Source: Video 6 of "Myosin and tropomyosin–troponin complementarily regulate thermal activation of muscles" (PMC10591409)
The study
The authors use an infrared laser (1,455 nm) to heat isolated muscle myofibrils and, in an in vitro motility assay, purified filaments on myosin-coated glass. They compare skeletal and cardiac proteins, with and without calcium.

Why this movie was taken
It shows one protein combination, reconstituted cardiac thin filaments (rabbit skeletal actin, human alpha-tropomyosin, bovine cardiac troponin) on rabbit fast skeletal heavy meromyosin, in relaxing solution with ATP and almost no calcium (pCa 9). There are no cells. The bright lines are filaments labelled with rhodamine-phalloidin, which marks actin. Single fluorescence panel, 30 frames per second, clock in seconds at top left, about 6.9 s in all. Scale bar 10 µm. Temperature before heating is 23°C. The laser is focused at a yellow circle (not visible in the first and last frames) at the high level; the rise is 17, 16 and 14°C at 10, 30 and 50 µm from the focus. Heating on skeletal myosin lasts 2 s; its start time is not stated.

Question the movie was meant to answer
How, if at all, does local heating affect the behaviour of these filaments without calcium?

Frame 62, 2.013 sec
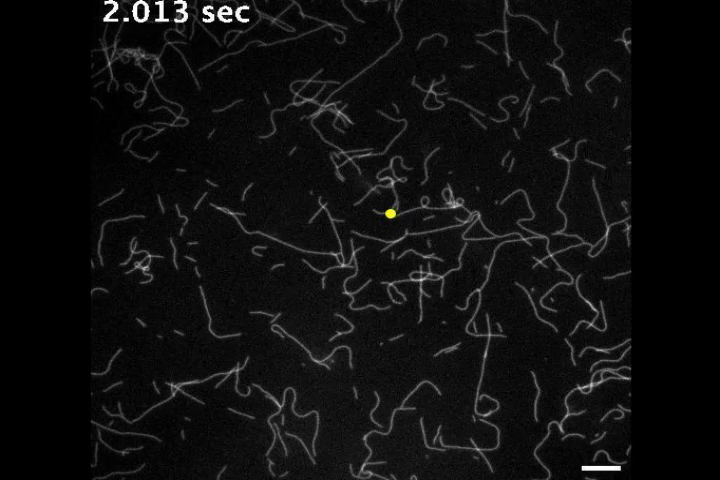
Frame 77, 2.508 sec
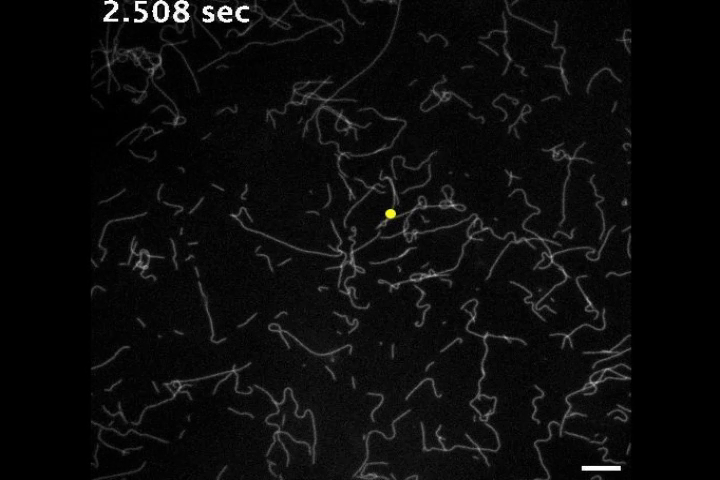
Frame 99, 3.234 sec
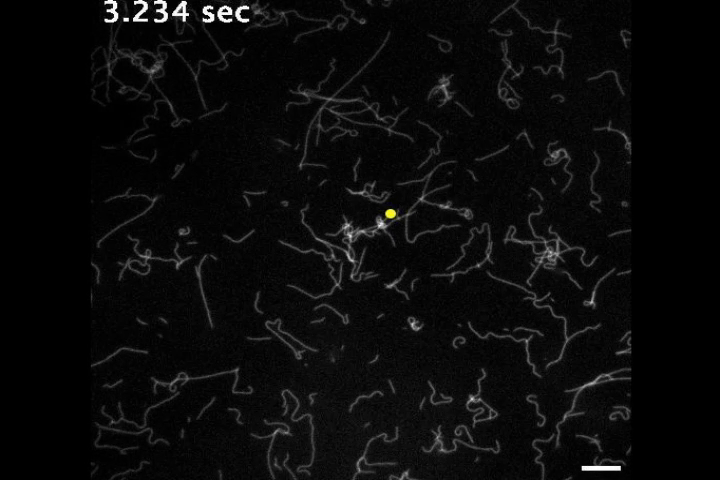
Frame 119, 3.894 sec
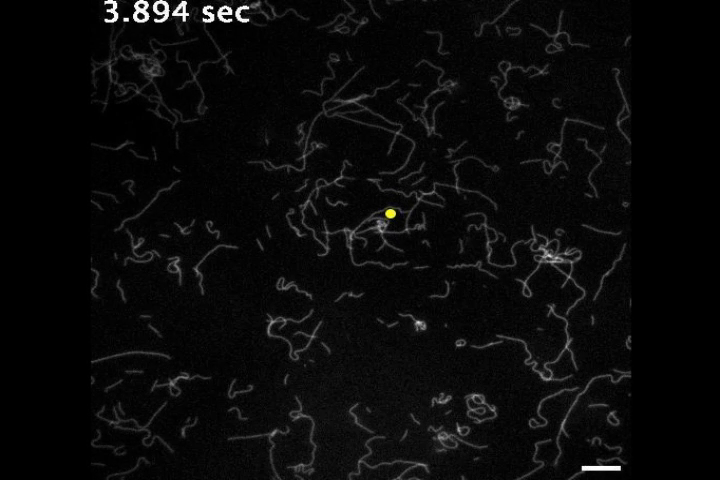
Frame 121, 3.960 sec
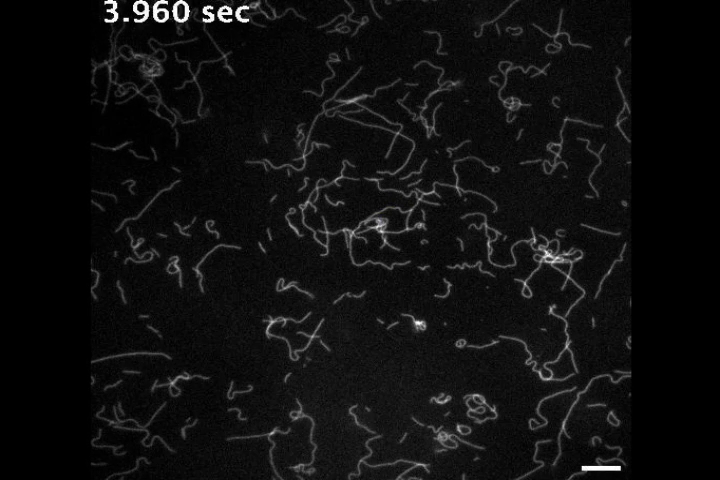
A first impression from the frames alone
Near-physiological warmth switches calcium-free cardiac thin filaments on, and cooling switches them off. Frames show: filaments hold their paths at 23°C, slide along their own contours in many directions throughout the 2 s of heating, and nearly stop after it. Established: at pCa 9 troponin-tropomyosin should block strong myosin binding. With the stated rises, filaments near the focus reach about 37-40°C, so the calcium-free block is leaky near body temperature. Inference: heat reversibly weakens the block. This would mean that assays at room temperature underestimate resting activation in a warm heart, although the myosin here is skeletal.

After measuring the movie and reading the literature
Warming switches on calcium-free heart filaments, mostly reversibly
In this one film, warming calcium-free heart-type filaments to about body temperature set 30 of 33 followed filaments sliding and cooling largely stopped them, as the authors already reported, although nearly half of those followed were still creeping a second or more after the heat went off.

Without calcium, troponin and tropomyosin should keep myosin from pulling on the filament. At 23°C they do: none of 46 tracked filaments exceeds 0.5 µm/s before heating. During heating 30 of 33 exceed 1 µm/s, with medians of 12.6 µm/s near the focus and 1.8 far from it, on few filaments because the fast ones are hard to follow. They move along their own axes, unrelated to the focus or to their neighbours, which rules out flow. When the laser goes off they slow sharply.

The other movies behave as they should. At pCa 9, sliding starts in four of four movies heated by 12-17°C, two of them with cardiac filaments, and in none of 44 skeletal filaments warmed by 3°C; with calcium the filaments slide throughout.

What is seen is the sliding; the cause is inferred. No opened movie contains bare actin or a calcium measurement. The paper supplies the missing comparison: bare actin already slides at 4.3 µm/s at 23°C and speeds up only modestly, so neither missing regulatory proteins beforehand nor faster myosin alone explains the onset. A leaky block near body temperature is the best reading. Whether the regulatory proteins detach or merely loosen is untested, and so is the meaning for a warm heart.

All this is the source paper's own claim, plotted and tabulated for this protein pair and explained the same way, with partial activation at body temperature already in the group's earlier review. The finding is real but published with this movie.

One detail is not in the paper as read: rest is not fully restored. Before heating 0 of 27 followed filaments moved more than 0.4 µm in 1.2 s; from one second after the laser, 13 of 28 did. The creep is mostly axial, strongest near the focus but not confined to it. Skeletal filaments repeat it after a 17°C rise (0 of 30, then 8 of 23), but not by count after 12°C (2 of 26, then 1 of 24), and it is absent on cardiac myosin, where it might be too slow to see.

A slow return of the block is one reading, not the leading one. Filament brightness ends slightly lower than bleaching predicts, as a degree or two of residual warmth would give, and 22 of 84 cardiac filaments already move at 26°C. Relaxing buckled filaments is a third possibility. Longer films with an independent thermometer would decide. 'Cooling switches them off' is therefore only mostly right on this time scale.

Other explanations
1) Flow or drift: rejected (<2%). No radial or neighbour alignment in the main movie, V4 still. Against: V3 shows weak radial (0.22, 16 movers) and neighbour (0.19, 8 pairs) components, too few to matter.
2) Free calcium rise: about 7%. Authors calculate a minimal change; not measured in this flow cell.
3) Undecorated actin before heating: <3%; it would slide at 4.3 µm/s at 23°C, but 0/46 moved. Loss of Tm-Tn during heating belongs to the best explanation.
4) Faster myosin alone: about 5%; contributes to speed.
5) Display artefact: rejected; brightness-relative thresholds give near zero before heating and in V4.
For the after-heat creep: (a) residual warmth, about 40%: filament brightness ends below what pre-heat bleaching predicts (main, near focus 0.87 against about 0.93; V2 0.96 against about 1.0). At the roughly 2.5-3% per °C implied by the drop during heating, this would be about 1-2.5°C, and 22/84 cardiac filaments move at 26°C. Against: brightness is flat by the last second, near/far ratio is back to 1.00-1.03, and skeletal filaments do not move at +3°C in V4. (b) Slow return of the Tm-Tn block, about 30%. (c) Relaxation of buckled filaments or release from sticky heads, about 30%; directed axial motion argues partly against it.

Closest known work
PMC10591409 (source; opened): same movie, same observation, same explanation. Nothing of the main finding is left as new; only the after-heat creep is unmentioned there.
PMC7179743 (same group's 2020 review; opened at selected passages): nearest other paper. Human Tm/bovine cTn filaments slide above about 35°C without calcium, about 30% of maximum at 37°C, read as partial diastolic activation, with Tm-Tn dissociation as a possible mechanism. Differs: review of earlier data; no after-heat kinetics in the passages read.
Ishii 2019a and Brunet 2012: primary precedents known only as cited in these papers; the first did not come up in a search of the open collection; neither opened.
PMC10630095 (commentary): not in the open collection.
PMC8476120 (abstract only): myosin release as regulated filaments turn off with less calcium; no heating.
Searches for after-heat sliding or slow return to rest found nothing; titles and abstracts only.

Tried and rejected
Raw frame differencing was dominated by noise and brightness. Whole-field new ground in V8 has a floor of about 0.05 before heating, worst at the edges, so near-focus values and tracks were used. V5 leaves only 5 tracks during heating, too few for a speed.
Results against a block-specific memory: V3 counts fall, 2/26 to 1/24; V5, where calcium has already lifted the block, also moves slightly more after heating (new ground 0.318 to 0.355 at 8 frames), so part of the rise may be general; the three larger V2 movers align poorly with their axis (0.58); creep in the main movie is not confined to the focus (7/19 beyond 35 µm); whole-field creep is still decaying (0.076 to 0.038); filament brightness is lower than bleaching predicts.
The near/far brightness ratio is a weak thermometer (0.97 during heating, sd 0.011).
Just after laser-off there is a hint of inward, neighbour-aligned motion (radial -0.21, cosine 0.23; 34 tracks, 19 pairs), too small to pursue.

